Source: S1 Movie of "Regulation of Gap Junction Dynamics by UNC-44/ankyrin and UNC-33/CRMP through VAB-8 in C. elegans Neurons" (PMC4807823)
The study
The authors use the PLM mechanosensory neurons of the nematode Caenorhabditis elegans to study how gap junctions are regulated. They follow the gap junction channel protein UNC-9, an innexin, by tagging it with GFP, and look for genes that affect its distribution.

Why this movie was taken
It is part of a check on whether a GFP tag at the N-terminus of UNC-9 affects the protein's function. It films animals carrying the unc-9(e101) mutation, without either of the two transgenes used in the companion movies: GFP-tagged UNC-9 (S2 Movie) and untagged UNC-9 (S3 Movie), each expressed from the unc-9 promoter. The movie is a single transmitted-light view of whole animals on a plate surface; no fluorescent marker is shown, and the dark colour of the animals is not a reporter. The strain is known from the caption and file order, as no label is visible in the frames supplied. Frame interval, total real time and scale are not stated.

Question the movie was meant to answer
How do unc-9(e101) animals move on a plate?

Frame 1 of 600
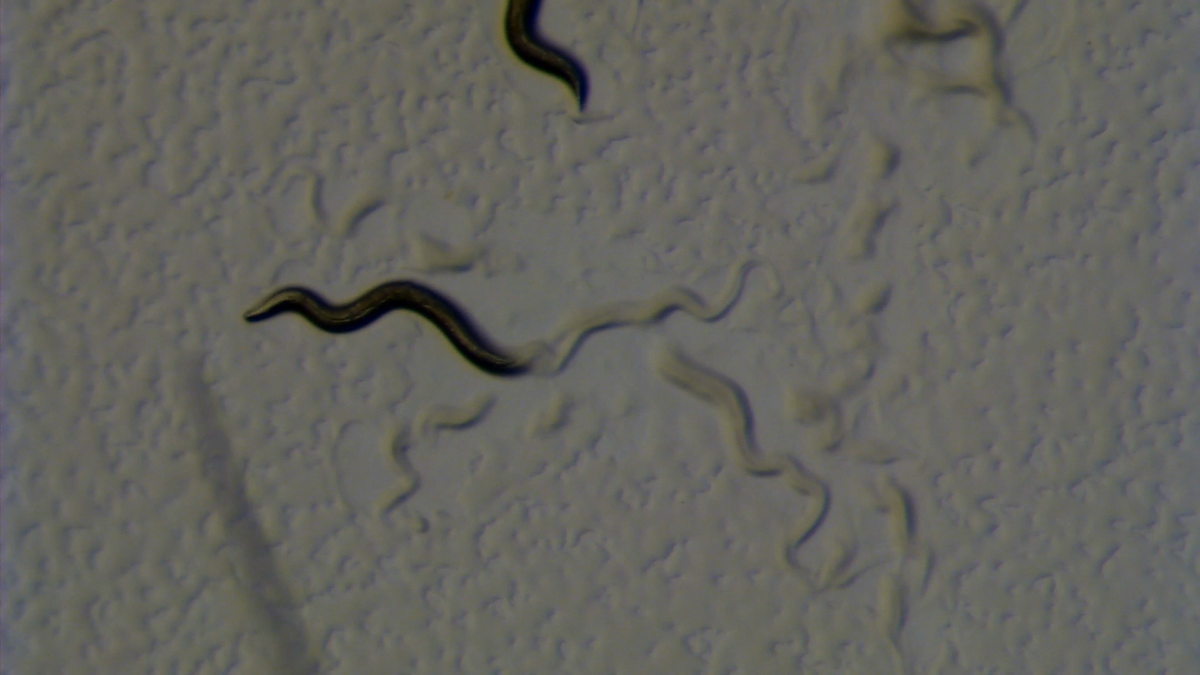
The system is the locomotor circuit of C. elegans. Command interneurons set the direction of travel, B-type motor neurons drive forward and A-type backward crawling, and dorsal and ventral body-wall muscles contract alternately, helped by GABAergic cross-inhibition. The resulting bend travels along the body and pushes it through its own groove. In earlier work, UNC-9 was shown to form gap junctions between body-wall muscle cells and, together with the innexin UNC-7, between command interneurons and motor neurons. Loss of this coupling upsets the balance of forward and backward drive and gives kinked, uncoordinated movement. Here unc-9(e101) animals carry no rescuing transgene, so they set the defective baseline against which tagged and untagged UNC-9 can be judged.

At the start, the one animal fully in view holds several alternating bends, so its muscles can still contract on opposite sides at different points along the body. The paler, tapered end farthest from the groove is probably the head. A wavy groove continues from the other end, suggesting earlier travel, while short, isolated impressions nearby may record animals shuffling in place, though their makers are unknown. A second animal is only partly visible. A single posture cannot show whether bends propagate.

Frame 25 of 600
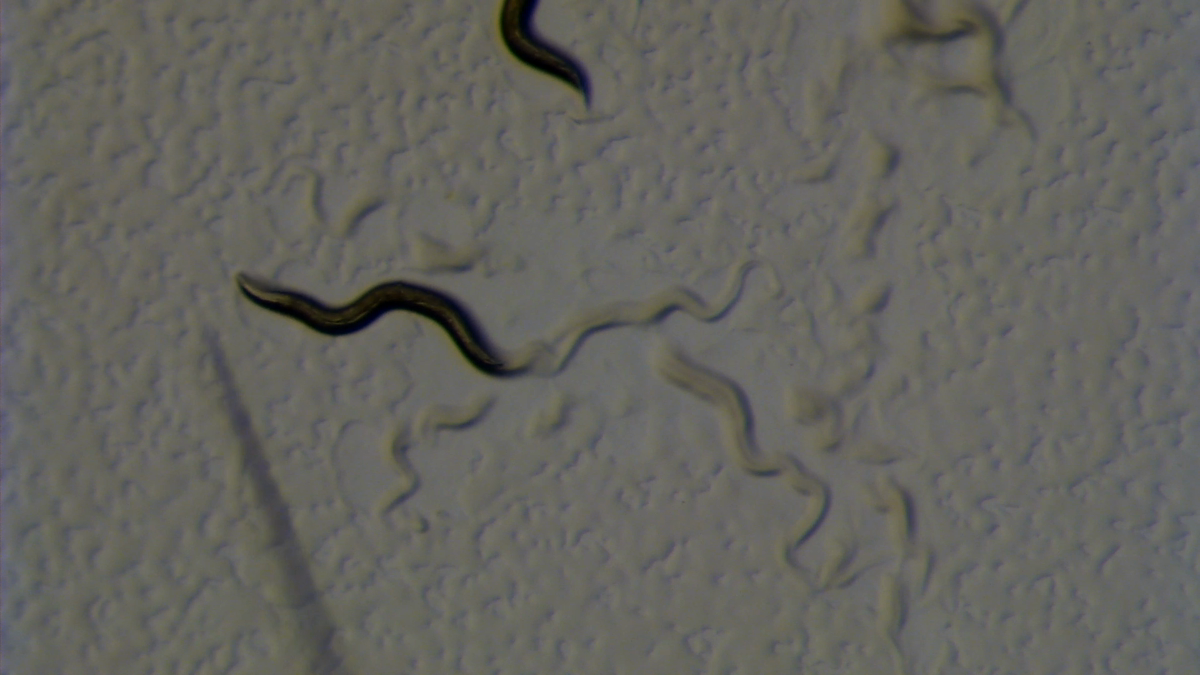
The head and neck are bending while the rest of the body largely holds its shape. The head first curls slightly further to one side, then the neck bend unwinds and the head swings across to the other side. Control of the neck and head muscles can therefore still alternate between the two sides. In other work, head motor neurons such as SMD and RMD drive these swings, and proprioceptive B-type motor neurons carry the bend rearward during forward crawling.

Here the mid-body bends stay almost fixed and the tail shifts forward only slightly, so the head swing produces little progress. In normal crawling, bends can also stay fixed on the surface while the body slides through them; it is the lack of clear advance that matters. Weak transfer of head bending into body drive would fit loss of UNC-9, but a pause would look the same.

A thin tool, probably the experimenter's pick, hovers near the head. No contact is visible, so the swing cannot be called a touch response.

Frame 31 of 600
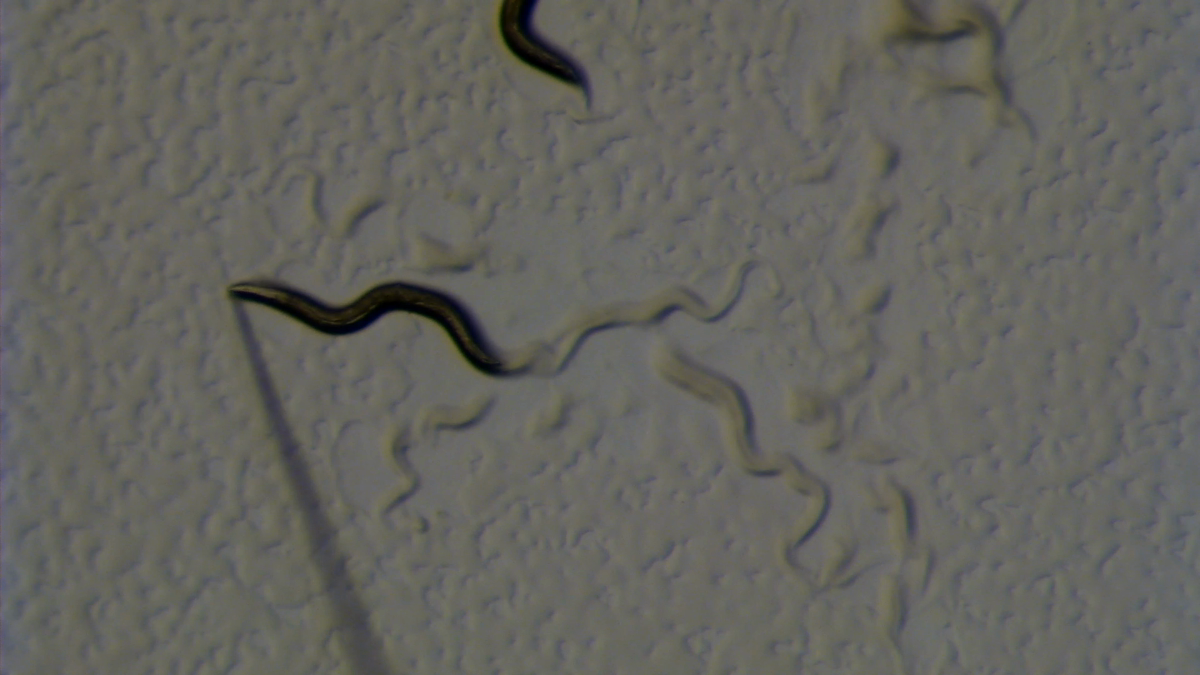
The head's last swing is now being undone: the neck muscles unwind the curl and the nose comes back from the far side, while the rest of the body stays locked in its existing bends. The curl straightens within the first two or three frames. The nose then reaches slightly farther forward and has begun to tip back toward the side it first faced. Head motor neurons are therefore probably still switching sides, but mid-body and tail stay in place, so this bend has not become a travelling wave. That extends the earlier picture of active head muscles with little body drive, though a pause remains possible.

The pick reaches the nose only in outline. Its shaft is still strongly blurred, so it is probably above the animal and contact is unlikely. The unwinding was mostly over before the two overlapped, so touch did not cause it. In wild-type animals, nose touch excites ASH, FLP and OLQ sensory neurons, which recruit backward command interneurons such as AVA and trigger reversal. No withdrawal is visible, and none would be expected before a real touch.

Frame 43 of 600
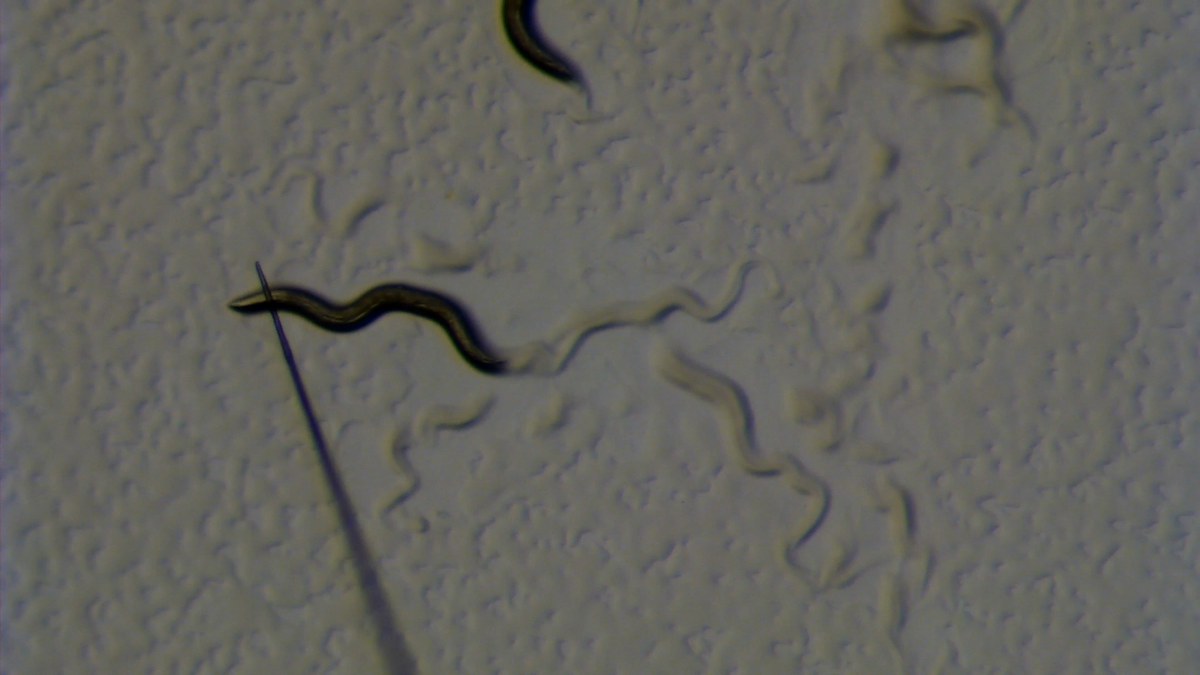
The head muscles carry the nose on into a small bend toward the side from which the pick enters, while the body-wall muscles behind the neck still hold their old curves. The nose tips mostly in the first half of the interval, then holds with slight relaxation. The mid-body bends and tail barely shift, so neither a forward wave nor a reversal has begun. Head motor neurons are probably active without effectively recruiting the body motor circuit, although quiescence remains possible.

The pick moves across the head just behind the nose and sharpens as it descends toward the animal's plane. Contact is now plausible, but the head is not visibly dented or pushed. In wild-type animals, touch to the front of the body excites ALM and AVM, which promote reversal through AVD and AVA. Without a clear moment of touch, the lack of withdrawal cannot yet be called a failed response.

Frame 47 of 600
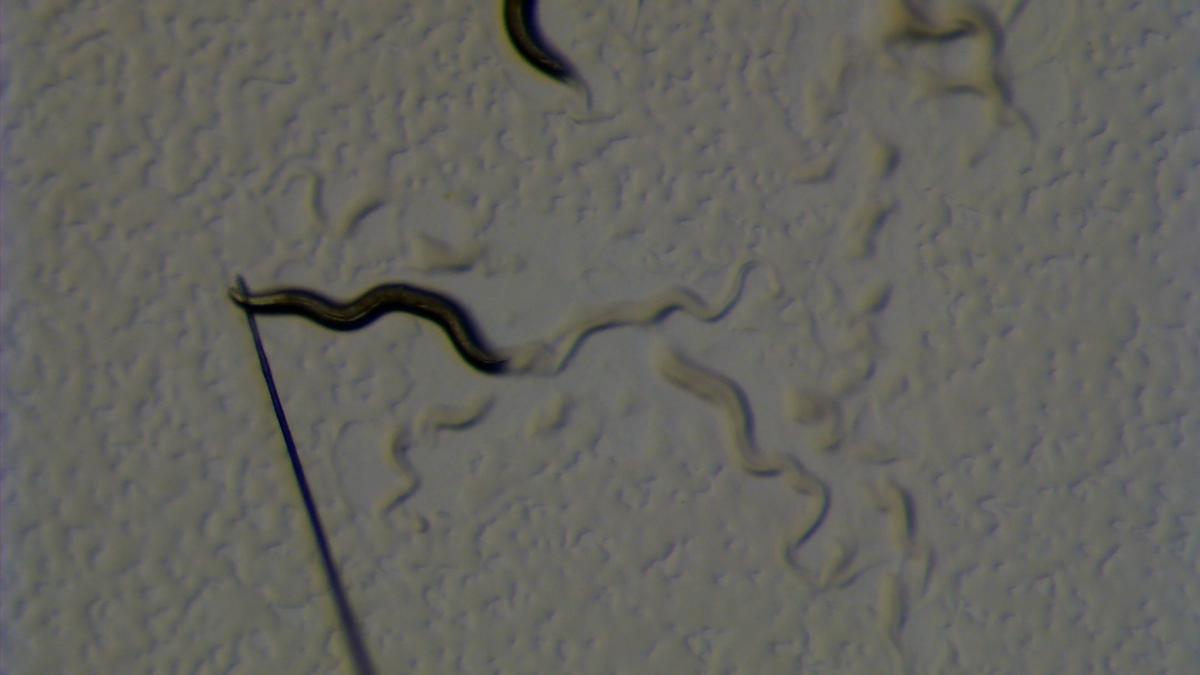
The head muscles probably reverse their small bend, now turning the nose away from the side where the pick enters, while the trunk muscles keep the same curves. The nose begins to lift out of its previous tilt midway through the interval and is most clearly curved at the end, as the pick slides forward from behind the head to the nose. This could be ordinary foraging driven by RMD and SMD neurons, or an early head-withdrawal response, which in wild-type animals involves OLQ and IL1 neurons and RMD. A passive push by the pick is also possible, although its tip is drawing back slightly the opposite way.

The pick shaft is now sharply focused near the animal's plane, making contact likelier but still unproven. Mid-body bends and tail do not move, so no backward wave has started. A defect in passing head signals to the A-type motor circuit would fit, but the interval is too short to show that reversal has failed.

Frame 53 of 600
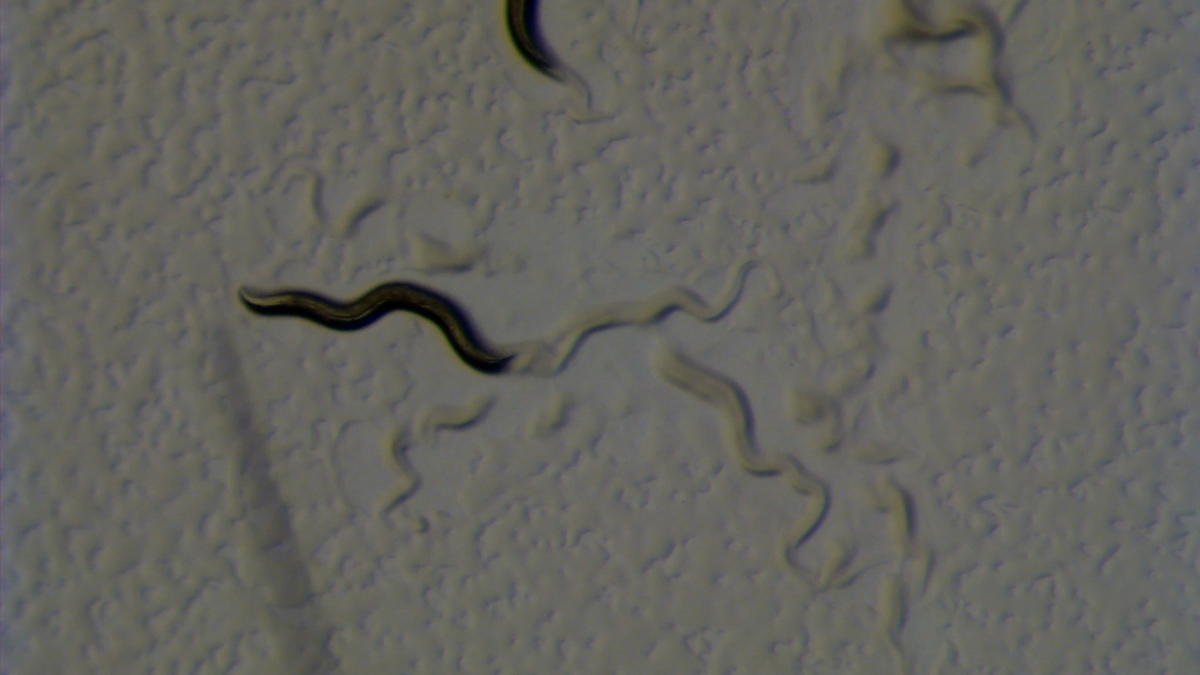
The animal's head draws back very slightly while the pick rests across the nose, and the tail end edges rearward by an even smaller amount, with the mid-body bends still in place. This may be the first trace of a reversal, but it is only a small fraction of a body length and no bend travels toward the head. Shortening of the head by its own muscles, or slight dragging by the pick, could explain it equally well.

The pick stays sharp over the nose for most of the interval, then lifts away at the end, making touch probable but still unproven. The uncovered nose still curves away from the side where the pick entered. That weakens the idea of a push by the pick alone and suits a bend held by head muscles, although friction with the agar could also keep it there.

If touch neurons did fire, the A-type motor circuit has yet to produce clear backing. Such weak output would fit loss of UNC-9 coupling, but the frames after release must decide.

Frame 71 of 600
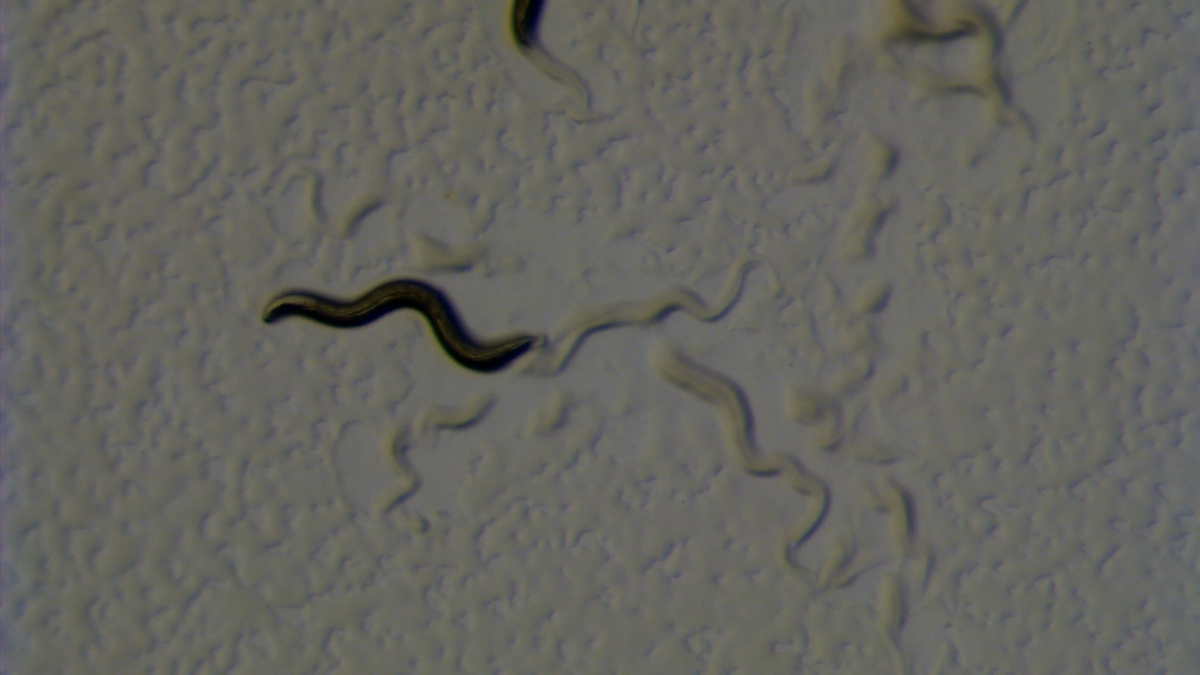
The animal is now backing, so its reversal circuit can drive the body muscles, though only weakly. After the pick leaves, the tail first bends more sharply toward one side and then extends rearward, while the head withdraws by a comparable distance, roughly a tenth of a body length. Because both ends shift together, this is not just head shortening, and continued movement without the pick argues against dragging. The small retreat in the last note was probably its start.

The trunk bends stay nearly fixed on the agar as the body slides back through them, so relative to the body they travel headward. A-type motor neurons, recruited by AVA, probably drive this wave. Touch is the likely trigger, but spontaneous reversal remains possible. The nose straightens, then curves to the opposite side, so head bending continues.

The second animal also slides away, exposing more of its groove without visible prodding. unc-9(e101) therefore does not abolish translocation; whether this reversal can be sustained is still open.

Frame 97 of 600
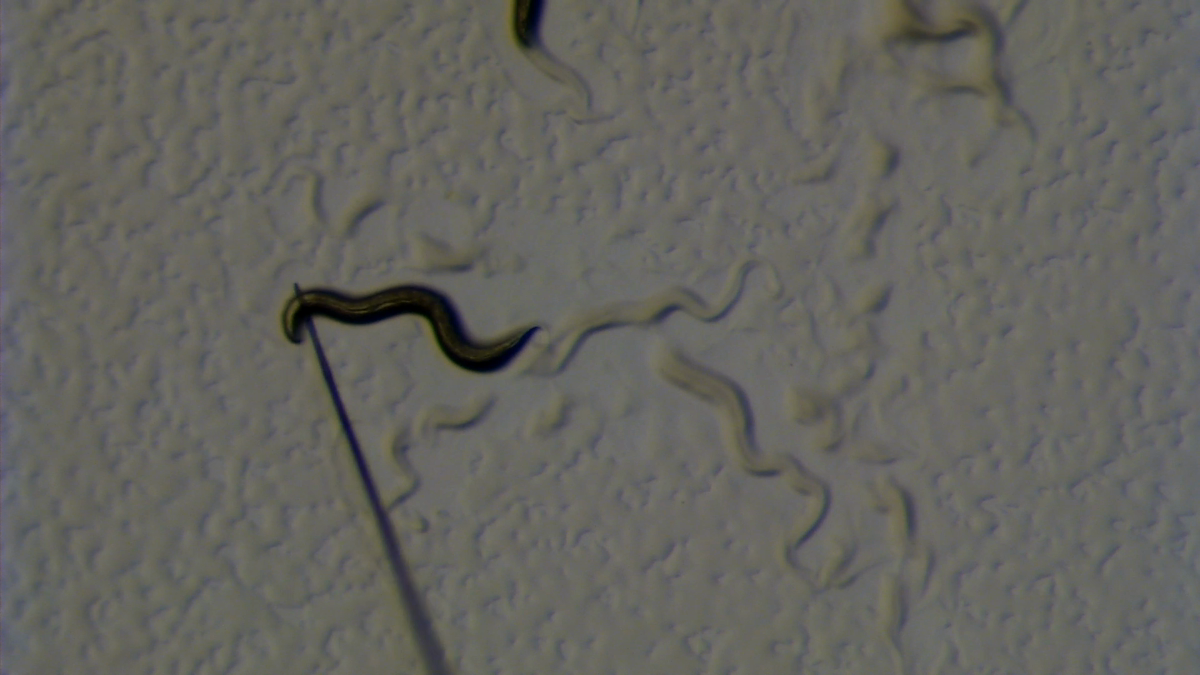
The reversal has nearly stalled, so the body motor circuit did not sustain the backing seen after the first prod. The tail end gains almost no further ground and the trunk bends stay in place, while the neck muscles curl the head deeply to one side. Most of the nose's small retreat comes from this curl. The tail then lifts slightly toward the opposite side, so muscles at both ends are working without a clear wave joining them.

In earlier work on *unc-7* and *unc-9* mutants, loss of coupling between AVA and A-type motor neurons left A and B outputs more nearly balanced, giving stationary kinking instead of directed travel. That could explain this stall, although wild-type reversals also end, often with head turns.

The curl forms mostly before the pick reaches the head, so a new touch did not cause it. The pick now lies sharply across the head just behind the nose; contact is plausible, but no renewed backing follows yet. The second animal has also stopped.

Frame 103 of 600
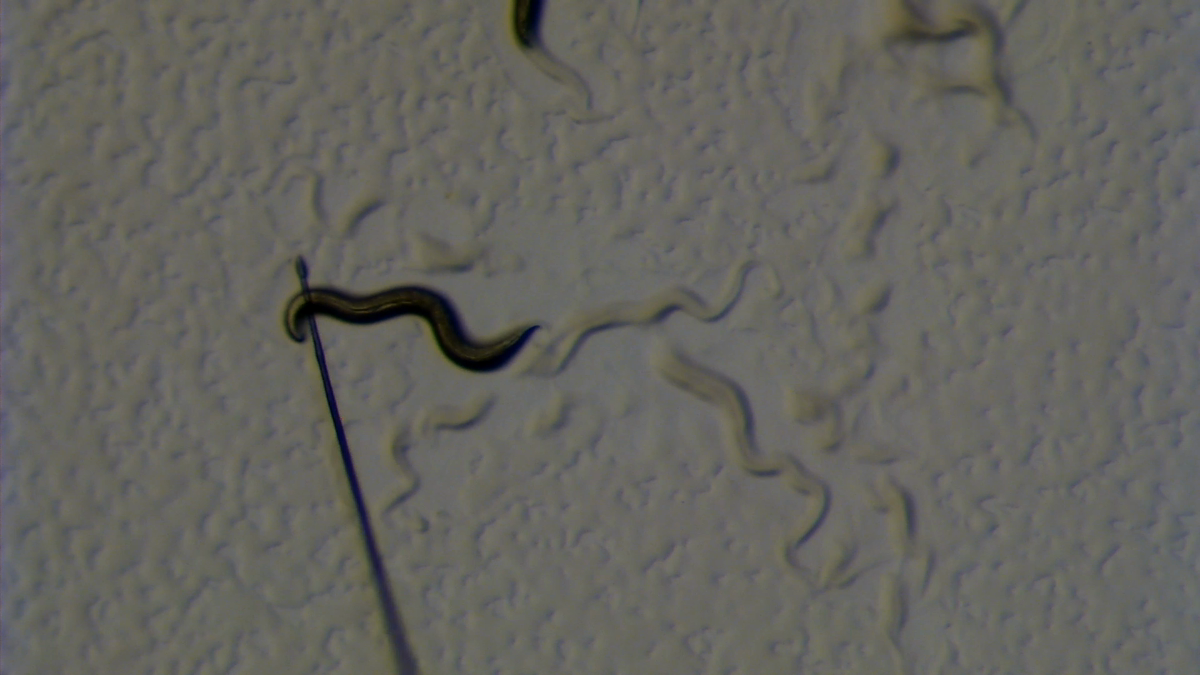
The animal holds still while the pick passes across its head, so no new response from the reversal circuit has reached the body muscles. The deep head curl, trunk bends and tail all stay in place. Sustained contraction on one side of the neck probably keeps the head curled, although friction with the agar could also hold the pose.

The pick's tip slides past the far side of the head and its shaft becomes sharp, so contact is likely, but the head shows no clear dent or displacement. After the first prod, backing became clear only some frames after likely contact, so this shorter wait cannot be read as a failed response. If backing does not follow, weak AVA-to-A-type coupling is one explanation. A weaker signal from touch neurons to interneurons is another, since in wild-type animals AVM connects to AVD partly through gap junctions. Movement alone could not separate these from a stroke too light to excite the touch neurons.

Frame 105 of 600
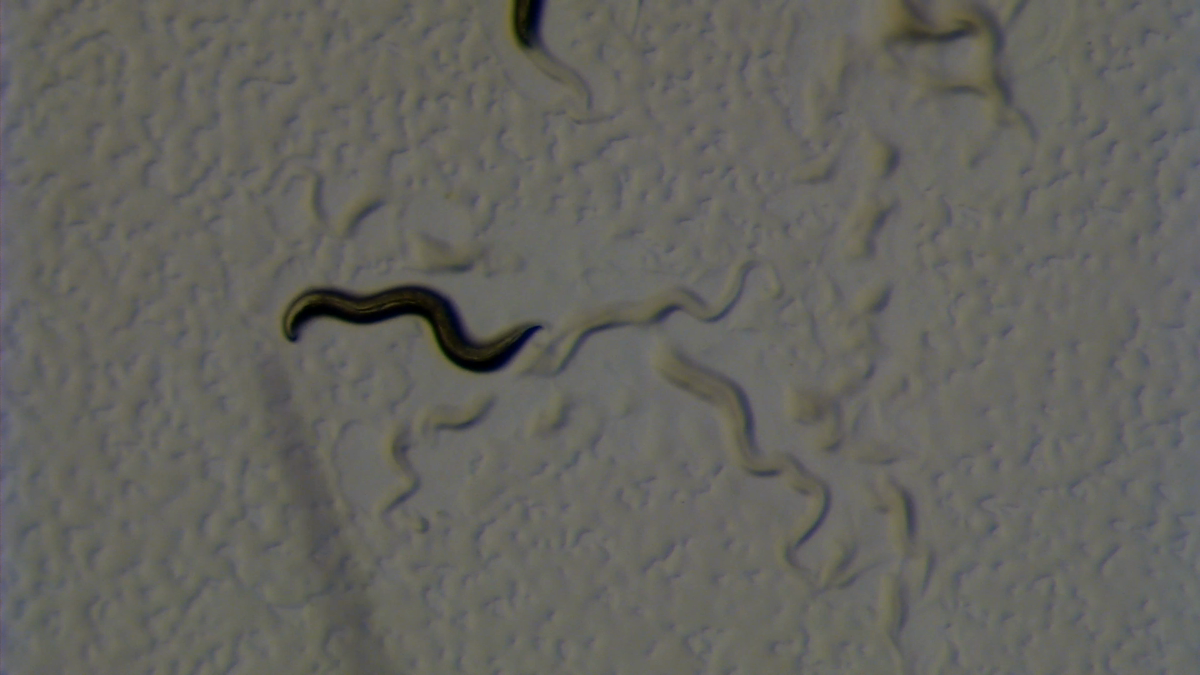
The head curl opens slightly as the pick lifts away, but the body muscles have not begun to back the animal up. The nose swings outward by less than a head's width, while the trunk bends and tail stay where they were. The neck muscles on the inside of the curl may be relaxing, or those on the outer side may be starting to pull, as in ordinary head bending driven by SMD and RMD neurons. A passive cause is just as plausible: the shaft sweeps forward past the nose as it rises, so it could have nudged the head or freed it from a light load.

The stimulus is now over, so any backing from here cannot be dragging by the pick. Only two frames have passed, too few to judge whether touch signals reach the A-type motor neurons through a circuit lacking normal UNC-9. After the first prod, clear backing also became visible only once the pick had left.

